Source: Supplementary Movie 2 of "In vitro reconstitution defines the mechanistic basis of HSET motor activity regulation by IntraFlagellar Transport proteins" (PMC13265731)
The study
The authors use purified proteins and TIRF microscopy, with no cells, to ask whether and how IntraFlagellar Transport (IFT) proteins affect HSET (KIFC1), a human mitotic kinesin-14 motor. HSET was made in insect cells; tubulin came from pig brain.

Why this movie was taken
It is the HSET-alone condition, for comparison with movies in which IFT proteins are added. GMPCPP-stabilized microtubules are attached to a passivated coverslip, and GFP-HSET (0.5 nM in the single-particle assay) is flowed in with ATP. Three stacked panels show the same field: top, tubulin (Atto 565 label); middle, GFP-HSET (488 nm channel); bottom, the 647 nm channel, which would report Alexa Fluor 647-labelled IFT proteins, though none are added here. In the frames, signal appears dark on a light background. Images are 1.4 s apart; the printed clock runs from 0.0 to 169.4 s. Playback is 10 frames per second. Scale bar 3 µm.

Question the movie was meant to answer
How do GFP-HSET particles behave on a microtubule over time when no IFT protein is present?

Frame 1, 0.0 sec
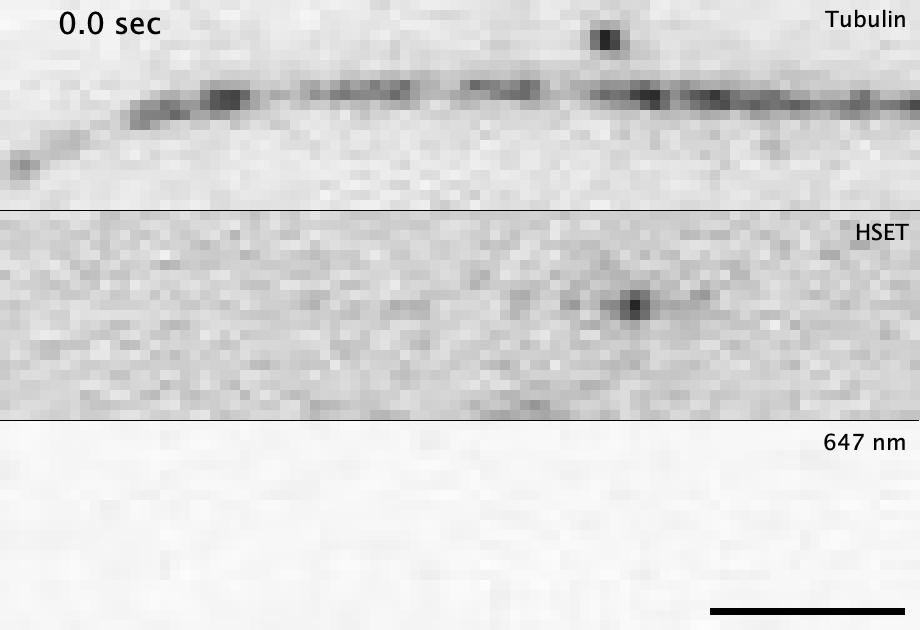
HSET is a human kinesin-14 that crosslinks and slides spindle microtubules in dividing cells. In its homodimer, two C-terminal motor domains use ATP to step or pull toward the microtubule minus end, while the N-terminal tails hold microtubules without needing ATP. From other work, a single HSET dimer on one microtubule is weakly processive at best and tends to diffuse, held by its tail, whereas several motors acting together can move directionally. The experiment asks what HSET does before IFT proteins have a chance to couple or activate it.

The track here is one GMPCPP-stabilized microtubule, which should neither grow nor shrink, so changes in the HSET signal should reflect the motor. Its patchy tubulin signal probably comes from uneven incorporation of labelled subunits, and nothing marks which end is minus. One clear GFP-HSET particle is bound partway along the lattice, matching the microtubule's position in the tubulin panel, while the rest of the lattice is nearly bare, as expected at subnanomolar motor. The 647 channel is blank, consistent with no IFT protein. One frame cannot show whether this particle is stationary, diffusing or walking, and its brightness alone does not establish whether it is one dimer or a small cluster.

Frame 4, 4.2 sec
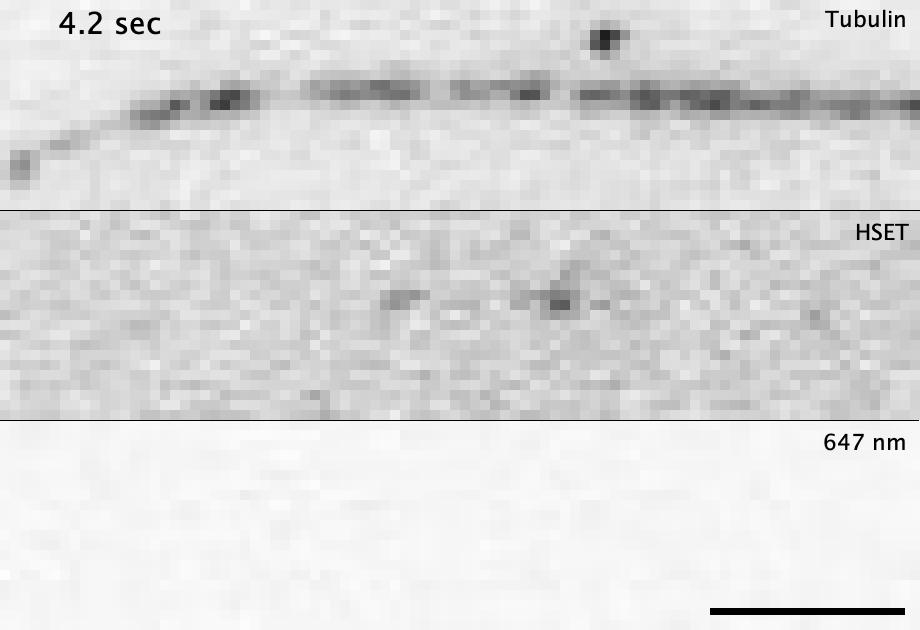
The HSET particle is mobile while it stays bound: over 4.2 s it shifts about 1.1 µm along the microtubule toward the curved, weakly labelled end in view. Its three displacements share a direction but are uneven, roughly 0.3, 0.2 and then 0.7 µm per 1.4 s. Thermal diffusion on a tail-held, ATP-independent contact can produce this, and three random moves would agree in direction one time in four. The implied diffusion coefficient, on the order of 0.1 µm²/s, is plausible for a weakly bound kinesin-14. Minus-end-directed walking is not excluded, but the average of nearly 0.3 µm/s would be fast for HSET, and polarity is unmarked. A reversal would favour diffusion.

The particle looks fainter at the end, perhaps because fast movement smeared its signal or one GFP bleached. A second, weak HSET spot now lies on the lattice about 2.4 µm ahead, possibly a newly landed motor, though one frame cannot confirm binding.

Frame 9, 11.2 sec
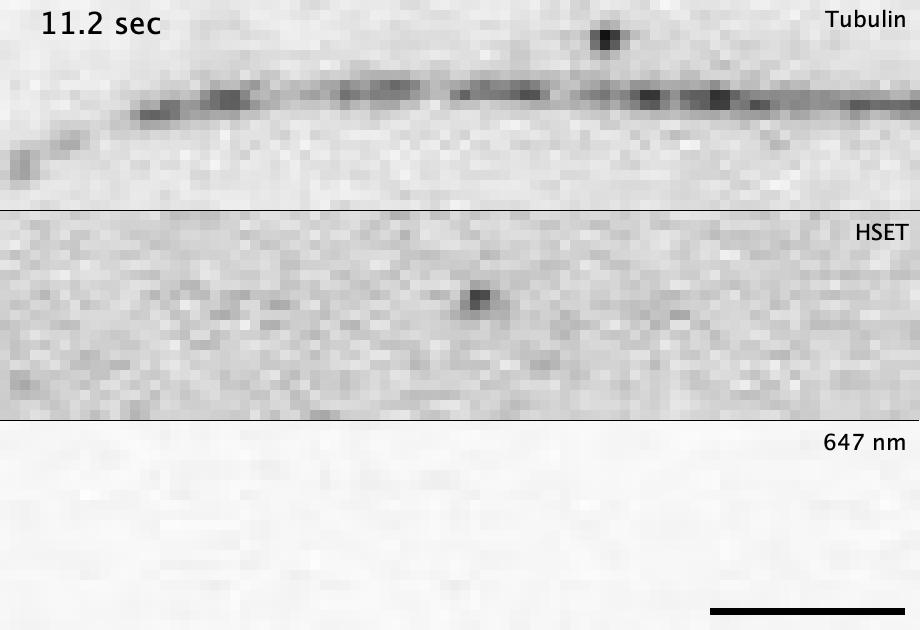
The HSET particle stays bound and keeps moving mostly the same way, but in bursts. It barely moves at first, shifts about 0.8 µm in one 1.4 s interval, slips back by 0.1-0.2 µm, advances about 0.6 µm, then stalls. The backward slip is close to one camera pixel, so it is not firm evidence of reversal. Since the start, the particle has gone about 2.4 µm in 11.2 s (roughly 0.2 µm/s), nearly twice the typical distance expected from diffusion with steps this size. That strengthens the case for a directional bias, perhaps ATP-driven stepping by a small HSET cluster, interrupted by pauses or tail-held diffusion. One track with unmarked polarity cannot settle this.

The particle's signal becomes compact and strong again, so its earlier fading was probably motion blur or noise rather than bleaching. The weak spot ahead fades within a few seconds, consistent with a brief HSET visit, though bleaching or noise could explain it. With the 647 channel still blank, no IFT signal accompanies this movement.

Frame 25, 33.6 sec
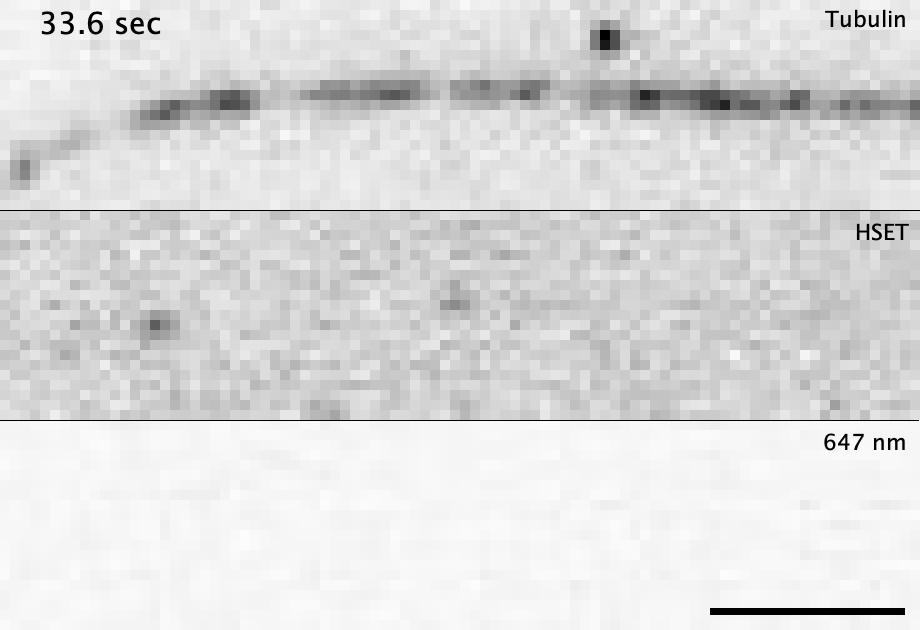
HSET's one-way drift does not continue. The long-lived particle slips back about 0.5 µm by 14.0 s, returns by 18.2 s, and reaches its nearest point yet to the curved end at 23.8 s. It then jumps back about 0.9 µm within 1.4 s and by 29.4 s lies within 0.15 µm of its 11.2 s position. These are genuine reversals, so my earlier case for a directional bias now looks weaker. Diffusion on a loosely held, probably tail-based contact explains the whole track better, although brief motor-driven runs remain possible.

The particle blurs into two faint patches at 22.4 s but is compact again on the next exposure, so it probably stayed bound while moving fast. Other HSET motors appear to visit briefly: weak, smeared spots lie behind it at 15.4, 26.6 and 29.4 s, consistent with fast-diffusing, short-lived binding.

A separate HSET motor lands near the curved end, where a strong, elongated spot at 32.2 s becomes compact about 0.6 µm nearer that end by 33.6 s. The original particle remains about 4.6 µm behind it, weaker but at a position continuous with its 30.8-32.2 s track, so the new spot is a new arrival rather than a jump.

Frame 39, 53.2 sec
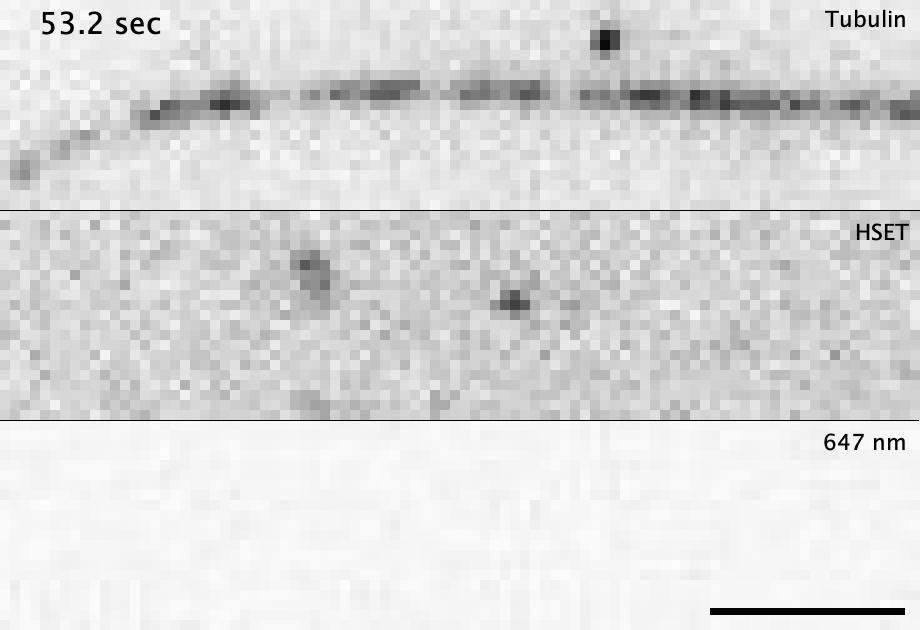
HSET now explores the lattice in both directions with no net run toward the curved end, as expected for tail-held diffusion rather than sustained walking. The central particle moves about 0.65 µm toward that end by 36.4 s, where it is compact again, then turns back by about 1.1 µm by 40.6 s, turns again to reach almost the same near point at 46.2 s, and returns by 49.0 s. Its small steps join these positions, so one diffusing HSET particle is the simplest reading. By 53.2 s a strong spot lies nearly 1 µm farther from the curved end than at 33.6 s.

Other HSET motors come and go. The compact spot near the curved end is gone by 36.4 s, leaving at most weak smears nearby. On the far side of the main particle, a weak HSET spot stays within about 0.3 µm for some 7 s, from 36.4 to 43.4 s, a longer visit than most.

Two spots about 0.8 µm apart at 50.4 s give way to one, which is strong by 53.2 s. They may have met, but detachment, bleaching or blur of one is equally possible. An elongated new signal at 53.2 s extends off the lattice, perhaps HSET landing, leaving or touching the glass.

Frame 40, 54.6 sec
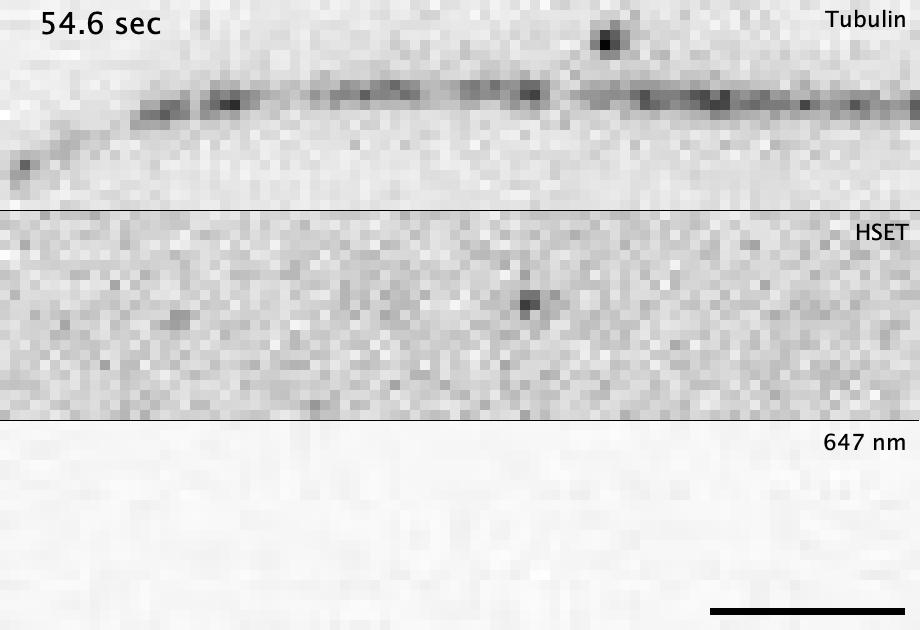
HSET shows two kinds of binding here: one motor, or small cluster, holds the lattice while another leaves within a frame. The strong particle stays compact and shifts only about 0.2 µm farther from the curved end, one to two camera pixels. That is a small step compared with its earlier 0.6-0.8 µm moves and is within what tail-held diffusion would give, so it adds no evidence for directed walking.

The elongated HSET signal that reached off the microtubule is gone after 1.4 s. This argues against lasting attachment to the glass and fits a motor in transit near the surface or a failed landing, though bleaching is possible.

A weak HSET spot now lies on the lattice toward the curved end, about 2.2 µm from where the lost signal met the microtubule. At the roughly 0.1 µm²/s estimated earlier, diffusion along the lattice would rarely carry a motor that far, so it is more likely a separate arrival, a rebinding after a hop through solution, or noise.

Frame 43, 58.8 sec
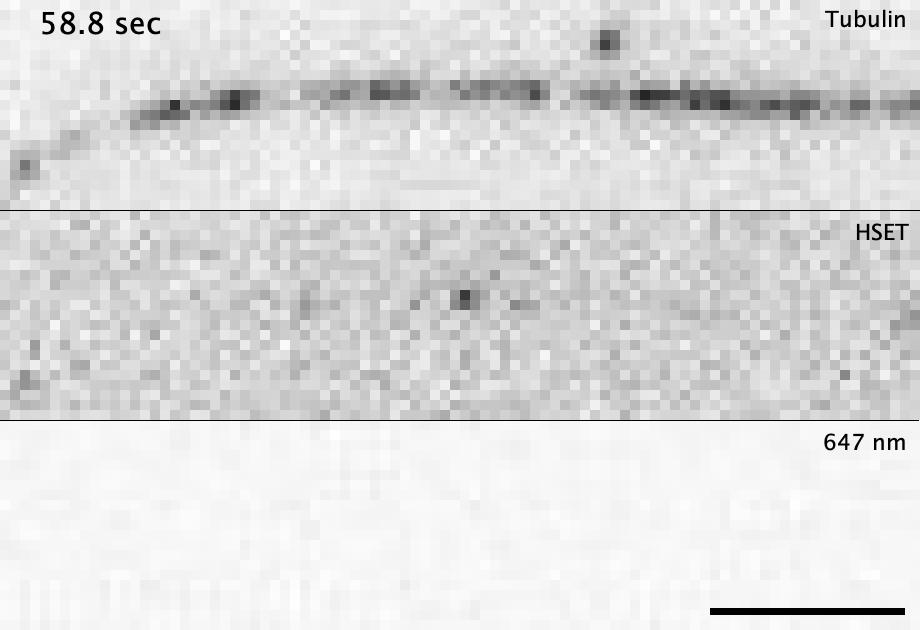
The bound HSET goes on diffusing along the lattice. It shifts about 0.8-0.9 µm toward the curved end in the first 1.4 s, slips back roughly 0.2-0.3 µm, then advances about 0.4 µm, ending about 1 µm nearer that end than at 54.6 s. The first move would need at least 0.6 µm/s, well above the gliding or walking speeds of around 0.1 µm/s typical of HSET in other work, so ATP-driven stepping is unlikely to account for it. Together, the three moves give roughly 0.1 µm²/s, matching the earlier diffusion estimate and a loose, probably tail-based hold, though weak motor bias could be hidden within it.

The particle's signal is faint and smeared along the microtubule after the large move, then compact and strong by 58.8 s, supporting motion blur over loss of motors.

The weak HSET spot toward the curved end is gone by 56.0 s, so it was a brief visit or noise. Any other signal on the lattice is too faint to call binding.

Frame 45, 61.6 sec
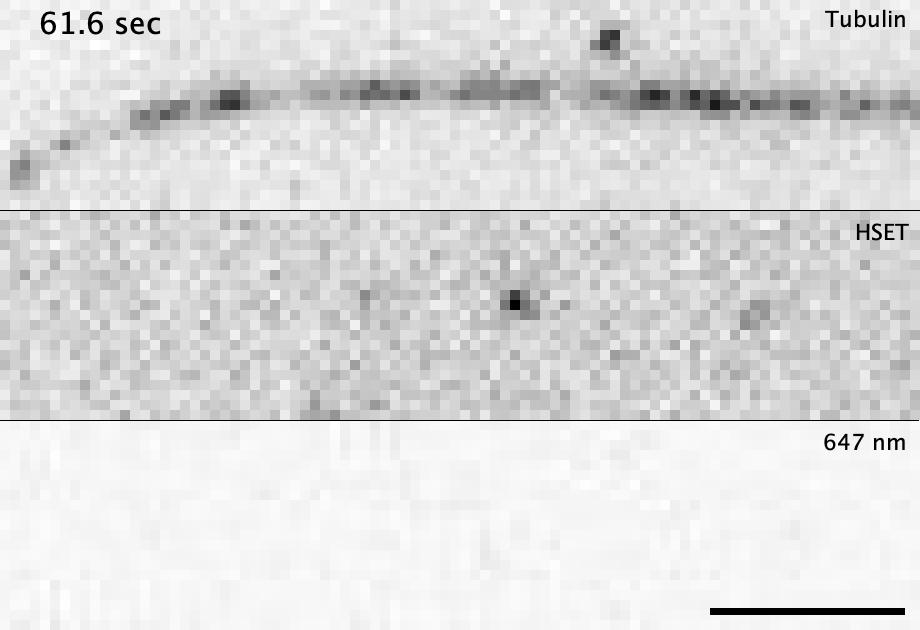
The HSET particle reverses again, as tail-held diffusion predicts. It moves about 0.8 µm away from the curved end in 1.4 s, then hardly shifts, returning to within about 0.2 µm of its 54.6 s position. Large moves of similar size and speed in both directions within a few seconds are hard to explain by minus-end walking on one polar track, although some motor bias could remain hidden. The particle stays compact at 60.2 s, so most of the move may have fallen between exposures. A swap is possible, but the faint signal near the new site at 58.8 s is weak evidence for it, because a weak GFP signal is present at that place in many earlier frames as well.

A second, weaker HSET spot appears about 4 µm farther from the curved end and is present at both 60.2 and 61.6 s, shifting roughly 0.35 µm toward the main particle. Its persistence on the lattice makes a newly landed, mobile motor more likely than noise. The fainter signal, perhaps from fewer motors or blur, does not reveal its copy number.

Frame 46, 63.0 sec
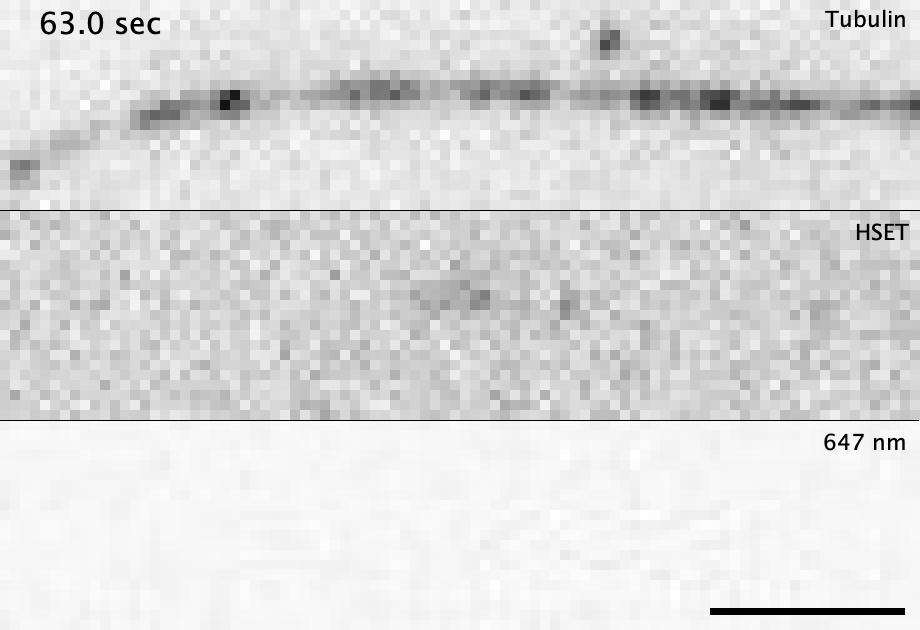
The main HSET particle probably keeps diffusing while bound, now in a fast phase. Its compact signal is replaced by a weak streak about 1.2 µm long on the lattice, with its darkest part about 0.5 µm nearer the curved end and a faint tail reaching about 1.6 µm from the old site. A motor sliding on a loose, probably tail-based hold during the exposure would spread its signal this way, as after the earlier large moves. Detachment with a new motor landing nearby, or several motors sharing the stretch, would look similar.

A faint HSET spot about 0.8 µm from the old site, away from the curved end, is not clearly new. That place has given a weak GFP signal in most frames since the start, only somewhat stronger now, so it could be a site where HSET exchanges rapidly or a fixed fluorescent speck.

The second HSET particle is gone from its place. The very faint patch about 1 µm farther from the curved end is another such standing signal, so it does not show where the motor went. Unbinding, bleaching or blur could each explain its loss.

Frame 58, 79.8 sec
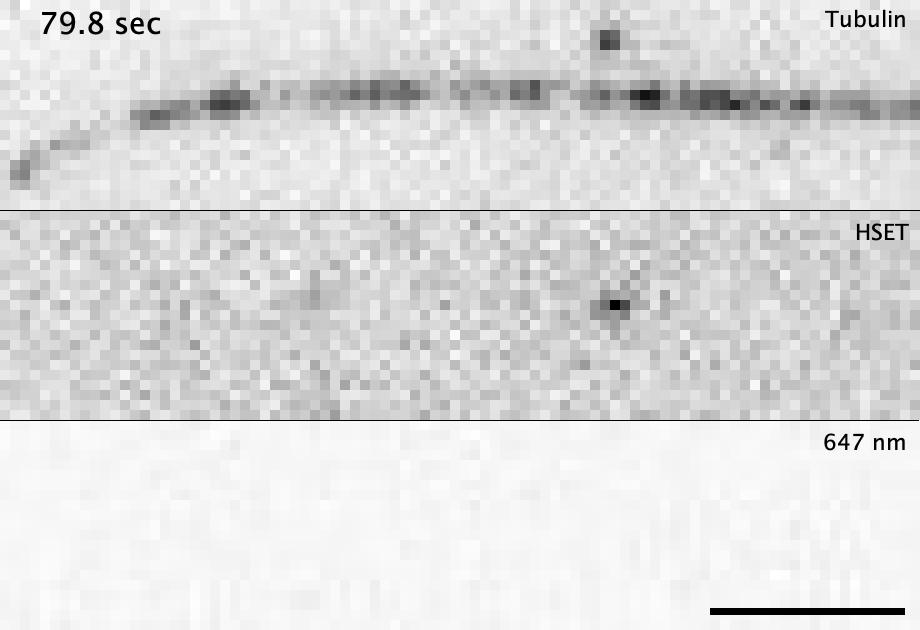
HSET makes a fast excursion and then becomes nearly immobile. By 65.8 s the streak has condensed into a compact spot near its earlier darkest part, supporting a bound, motion-blurred motor. HSET then lies about 1.1 µm farther from the curved end at 67.2 s and another 0.9 µm farther at 68.6 s, strong and compact each time. Such steps are large but possible for diffusion at 0.1 µm²/s and far too fast for HSET walking. The position in between favours one travelling particle, although a faint HSET spot already near the final site at 65.8 s leaves a swap possible.

Until 72.8 s HSET still wanders over about 0.8 µm and smears at 70.0 s. From 74.2 to 79.8 s it stays within about 0.15 µm, whereas the earlier diffusion would typically carry it about 1 µm. The motor may have a tighter grip, through its motor domains, several motors together, a lattice defect or glass contact. The stationary signal gives no sign of processive stepping despite ATP. It is darkest at 79.8 s, but fluctuates too much to show recruitment.

Toward the curved end, weak smears recur from 71.4 s, consistent with transient, mobile HSET.

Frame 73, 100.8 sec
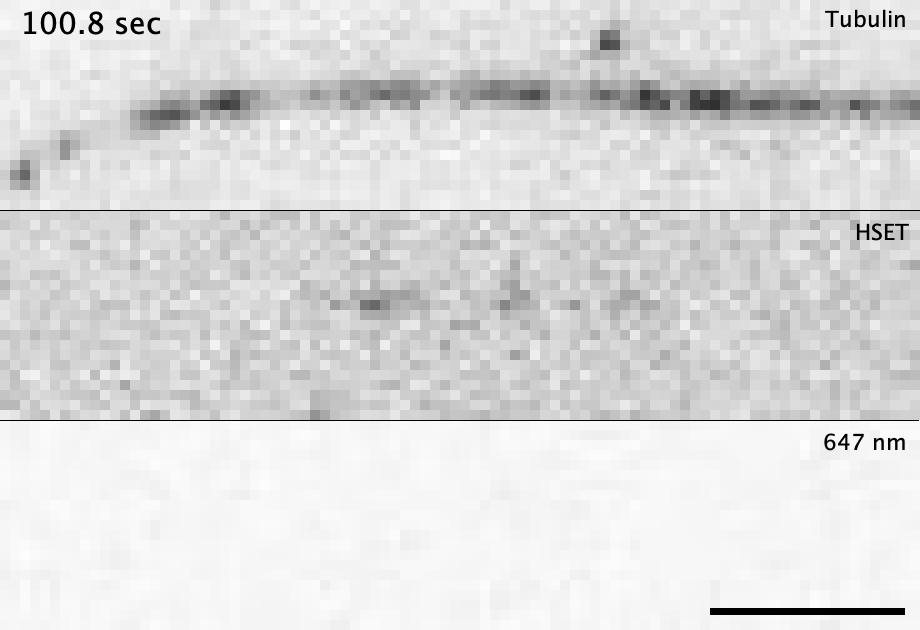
HSET keeps its nearly stationary hold for this whole interval. From 81.2 to 100.8 s its signal returns again and again to one site, with centres within about 0.1 µm of their mean, whereas diffusion at 0.1 µm²/s over some 20 s would typically carry it about 2 µm. The signal flickers, barely visible at 93.8, 98.0 and 100.8 s but compact at 92.4, 96.6 and 99.4 s, always in the same place. A motor gripping firmly there is the simplest reading, although motors exchanging at a trap would look alike. In other work, HSET lacking its tail binds only in brief, static events (PMC6037785), so motor-domain engagement could stop the sliding, though a lattice defect or glass contact could too. HSET does not walk away from the site despite ATP.

The held signal is on average weaker than at 79.8 s, which fits bleaching of one GFP in a dimer or loss of a partner.

Elsewhere binding is brief. Weak smears lie toward the curved end at 89.6 s, and HSET appears faintly at 99.4 s about 3.8 µm nearer that end, becoming a stronger smeared spot at 100.8 s. It is probably a new landing, because the held motor is still faintly present. No durable cluster is building up.

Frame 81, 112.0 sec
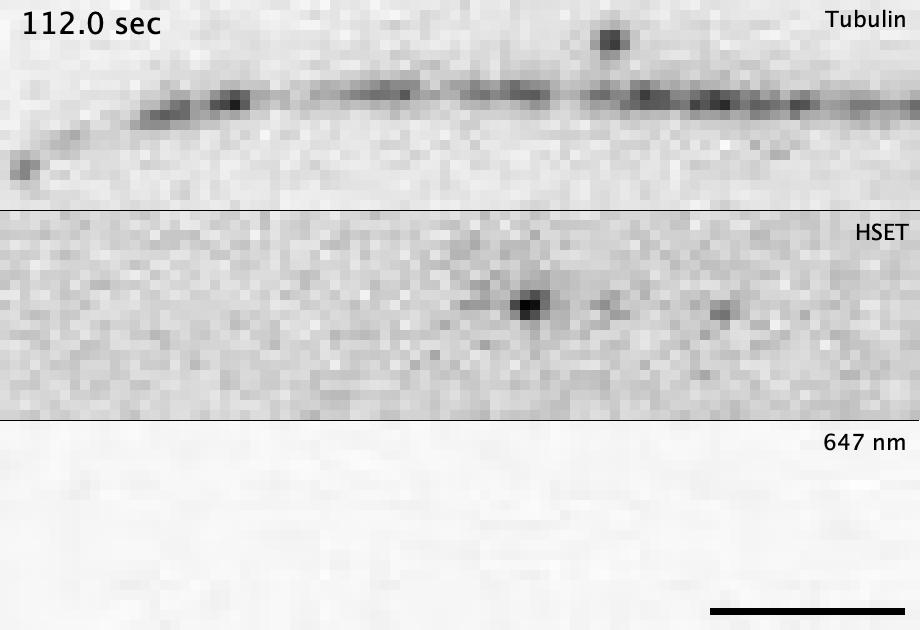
HSET remains held at one place on the lattice while other motors come and go around it. The held spot stays within about 0.1 µm from 102.2 to 110.6 s, at the site occupied since 74.2 s, and a weak remnant is still there at 112.0 s. It nearly vanishes at 103.6 s and returns at 105.0 s in the same place, so blinking, blur or exchange at a local trap are all possible. The hold has now lasted nearly 40 s, far beyond what the earlier free diffusion would allow. A lattice defect, nearby glass contact or firm motor-domain binding could explain it.

Other HSET motors are mobile and short-lived. A strong spot about 1.6 µm toward the curved end at 102.2 s is gone by 103.6 s. At 106.4 s HSET spots lie on both sides of the held motor, and by 107.8 s they are faint or shifted. A weak HSET spot returns near the 102.2 s place at 109.2 s and smears toward the held motor at 110.6 s. At 112.0 s HSET there gives the strongest signal of the movie so far, beside the still-occupied held site, so it is a second motor or group rather than the held one released. Several GFPs or little motion blur could make it strong. No sustained walking emerges.

